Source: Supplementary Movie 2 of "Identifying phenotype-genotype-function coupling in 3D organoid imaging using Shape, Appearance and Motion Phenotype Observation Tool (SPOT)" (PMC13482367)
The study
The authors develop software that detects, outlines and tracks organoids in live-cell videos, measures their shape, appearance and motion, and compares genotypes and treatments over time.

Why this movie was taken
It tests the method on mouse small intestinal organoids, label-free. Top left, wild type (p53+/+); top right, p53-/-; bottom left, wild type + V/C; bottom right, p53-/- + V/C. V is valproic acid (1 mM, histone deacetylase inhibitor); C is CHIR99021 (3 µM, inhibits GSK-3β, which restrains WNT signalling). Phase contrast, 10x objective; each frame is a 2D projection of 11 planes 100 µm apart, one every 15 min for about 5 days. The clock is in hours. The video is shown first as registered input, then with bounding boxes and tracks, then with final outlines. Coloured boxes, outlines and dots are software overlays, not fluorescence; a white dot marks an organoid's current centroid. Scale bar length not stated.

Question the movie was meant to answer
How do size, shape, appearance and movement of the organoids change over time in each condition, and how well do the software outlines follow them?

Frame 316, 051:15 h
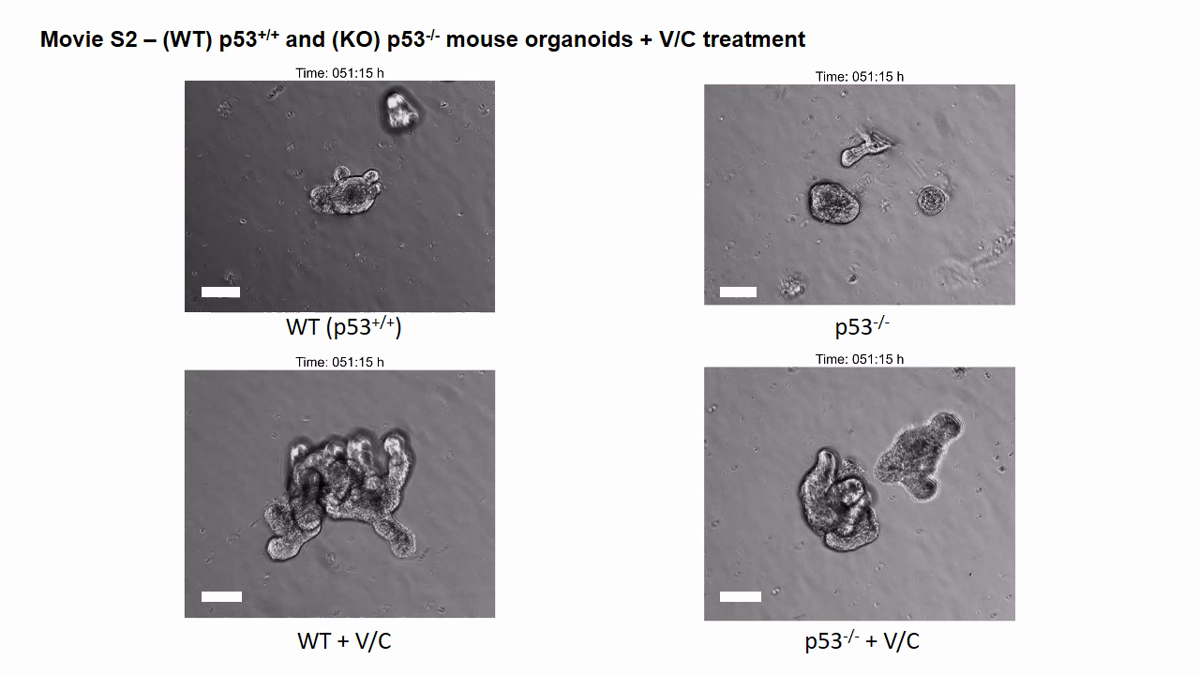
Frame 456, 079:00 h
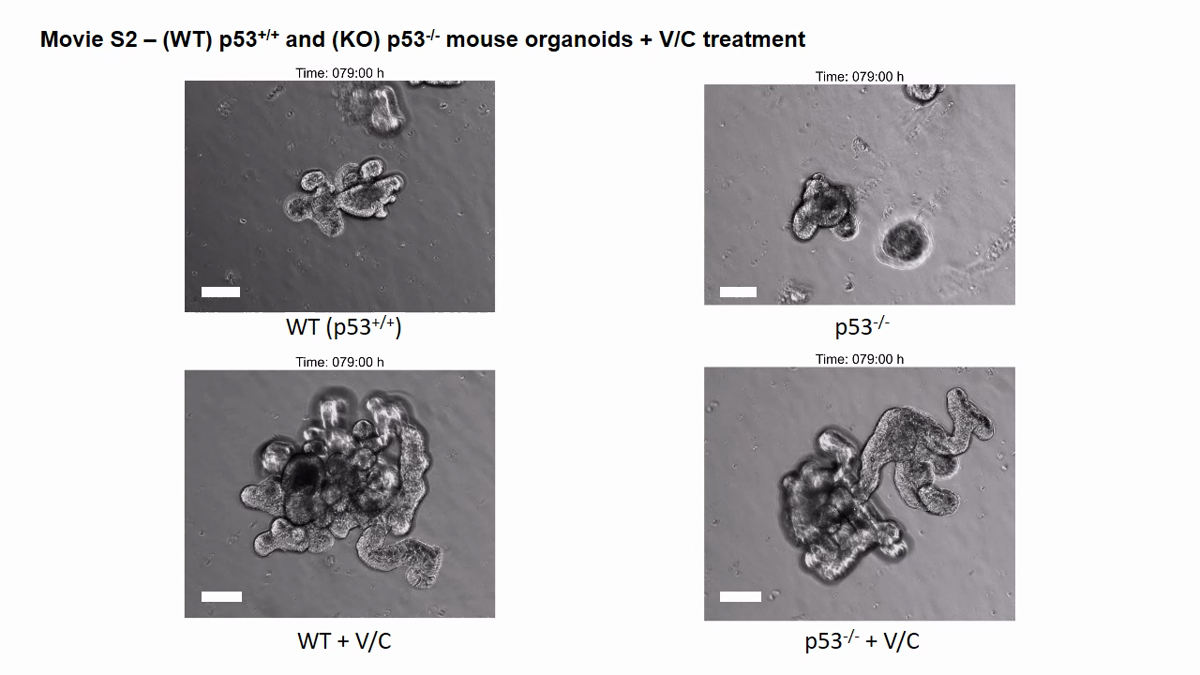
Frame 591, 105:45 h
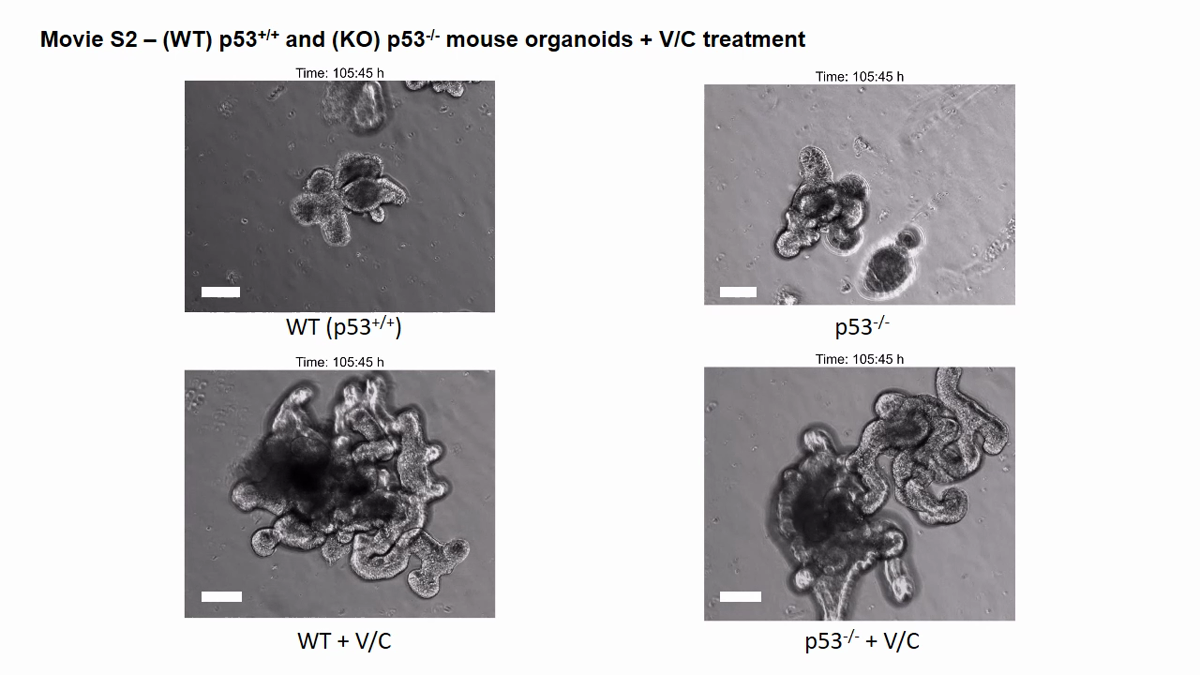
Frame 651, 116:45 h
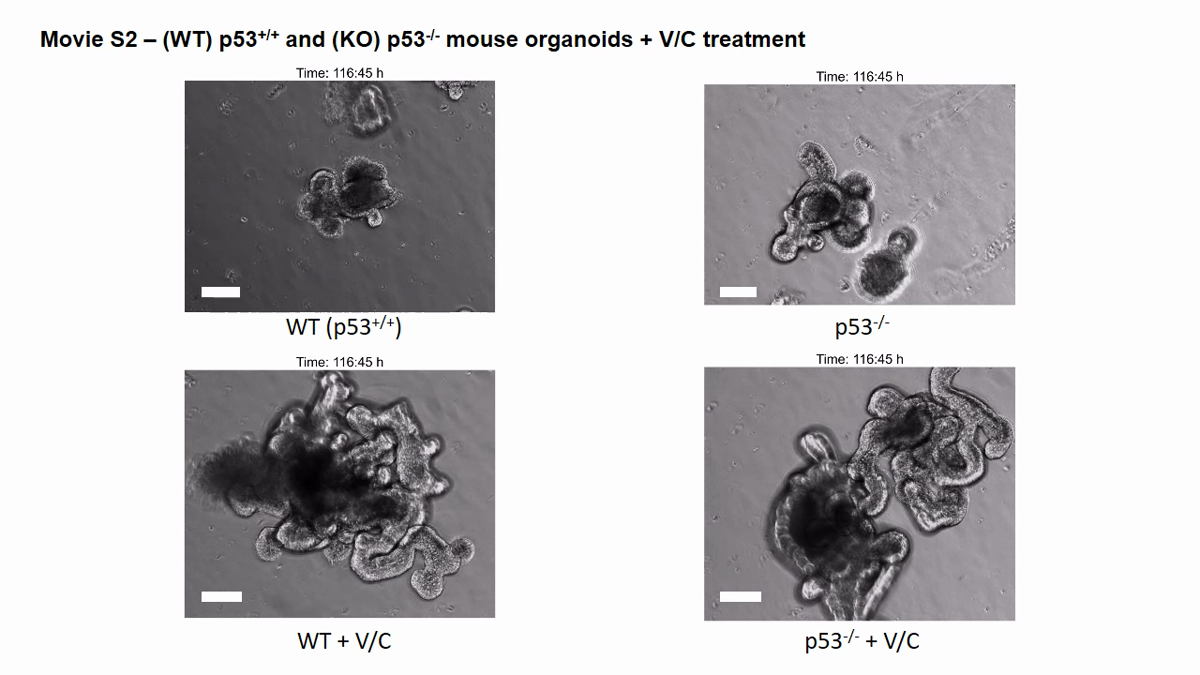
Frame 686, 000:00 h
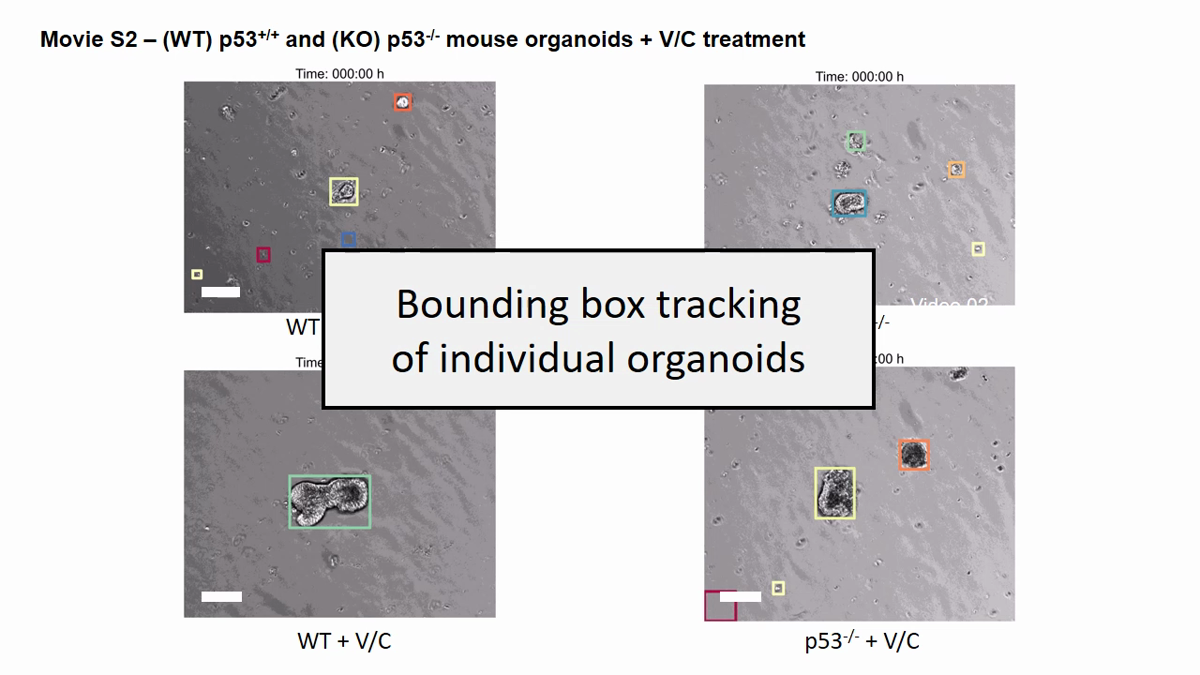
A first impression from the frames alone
A compact bright body crosses the gel and leaves a granular trail that lasts for days. Seen: a bright body enters at about 15 h, changes shape, crosses part of the field and exits at about 39 h. A granular, feathery trail stays along its route to the end of the movie, and the software outlines body and trail together near 37:30 h. The background does not mention such an object. Inference: it may be a motile epithelial fragment that sheds cells or remodels matrix, a residual stromal cell cluster, or a contaminant. The lasting trail means that the passage left material or changed the gel.

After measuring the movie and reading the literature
Crawling tissue fragment leaves a lasting gel track
In one dish of mouse gut organoids lacking p53, one small, apparently living fragment crawled through the view for about a day, and it and at least one larger neighbouring organoid left grainy tracks that were still there days later.

What cannot be settled comes first: there is one body, in one field, with no cell marker, no stain of the trail and no depth information. The other three movies cannot resolve such a trail.

The observation itself is sound. A small bright body enters the untreated p53-/- field at about 14 h and leaves at about 40 h. It rounds up, stretches, puts out prongs and turns back, with a net displacement of 78 px and a median step speed of 7 px/h. Behind it, texture rises from about 5.5 to 20 and is still 19 at 117 h. All 3 boxes on its route gain 2.6-3.2-fold, against 1.9 at the 99.5th percentile of uncrossed boxes. The track is absent beforehand and drifts with the gel debris to within about 4 px, so a scratch or optical mark is unlikely.

The body need not be a stranger. The round cyst in the same field moves 64 px in 34 h, and its vacated path gains 3.1-fold. A second organoid collapses, elongates and glides off, leaving streaks by eye, but only 1 of 3 boxes on its route exceeds the null. So 2 of 2 cleanly scorable movers left a wake, and a third is only suggestive. I therefore favour a small motile epithelial fragment, at about 65%. That is inference: a stromal or immune cell cluster fits the spindle shapes and the higher speed, and the body never shows a lumen or bud. A growing contaminant is unlikely, as the trail does not clearly widen or strengthen over three days.

What the track is made of is unknown. Shed cells, deposited matrix and a plastic groove all fit. Nor can p53 be credited. By eye no such tracks appear in the other panels, but an automatic measure of vacated ground rose about 2.2-fold in both V/C panels, so absence there is not measured.

The paper does not report the body or trail, though both are visible, unmarked and unoutlined, in Supplementary Figs 3c and 3h. The nearest paper opened describes chicken gut organoids migrating through Matrigel, with no trail found in it. Trails behind single migrating cells are known (abstracts only). What remains new is a lasting track behind moving mouse gut bodies: a modest extension, worth staining for DNA, membrane and laminin. A limited search does not prove absence.

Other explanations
1. Stromal or immune cell, or a small cluster of them: about 20%. For: spindle and three-pronged shapes, faster than the organoids, no lumen; myofibroblasts are thought to aid movement in the chicken organoids. Against: cultures described as epithelial; the cyst leaves a similar wake.
2. Contaminant organism: about 6%. For: granular trail. Against: over about 3 days the trail does not clearly widen or strengthen (SD 20 to 19), and organoids keep growing.
3. Passive drift of debris or a bubble at an interface: about 6%. For: fast last step, depth unknown. Against: protrusions, reversals, motion independent of static debris.
4. Scratch, optical or registration artefact: about 3%. Against: absent before arrival, appears progressively behind the body, drifts with the gel.
Overlapping possibility, not excluded: the body followed a pre-existing gel crack invisible at f101.

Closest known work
Nearest opened: PMC6514079: chicken embryo gut organoids in Matrigel; about 10% migrate, 10-20 um/h, movers elongate and reshape. Same: bodies moving through Matrigel with shape change. Differs: chicken, softer 50% Matrigel, myofibroblasts present, first 2-3 days; no trail reported in the passages read, and a word search for trail, track, trace, debris found none. It cites mammalian organoid fusion but says enteroid migration had not been studied. What remains new: a durable track behind mouse gut bodies.
PMC9885251 (opened in part): prostate organoids spreading on matrix; no trail in passages returned.
Abstracts only: PMC9091308 (hyaluronan and vesicle-rich trails of breast cancer cells), PMC9786993 (migrasomes), PMC8657402 (laminin-332 trails of keratinocytes), PMC8115695 (plastic collagen remodelling by mammary organoids).

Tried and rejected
Zero-drift estimate: invalid, window held the fixed scale bar; replaced by chained local registration. Area-based tracking merged body and trail; bright-core tracking used. The left control strip is crossed by the cyst after about 60 h. Trail correlation with f265 fell to near zero, suggesting moving granules; debris decays similarly, so rejected. First texture box on the elongated organoid's route was inconclusive (5.0-5.7 before, 5.4-6.8 after); repeat gave 1 of 3 boxes above null. Automatic vacated-ground measure across panels went against a clean p53-/- untreated specificity: both V/C panels also rose about 2.2-fold; claim of absence there reduced to by eye. Searches on enteroid motility, p53 and airway organoids gave no closer paper.

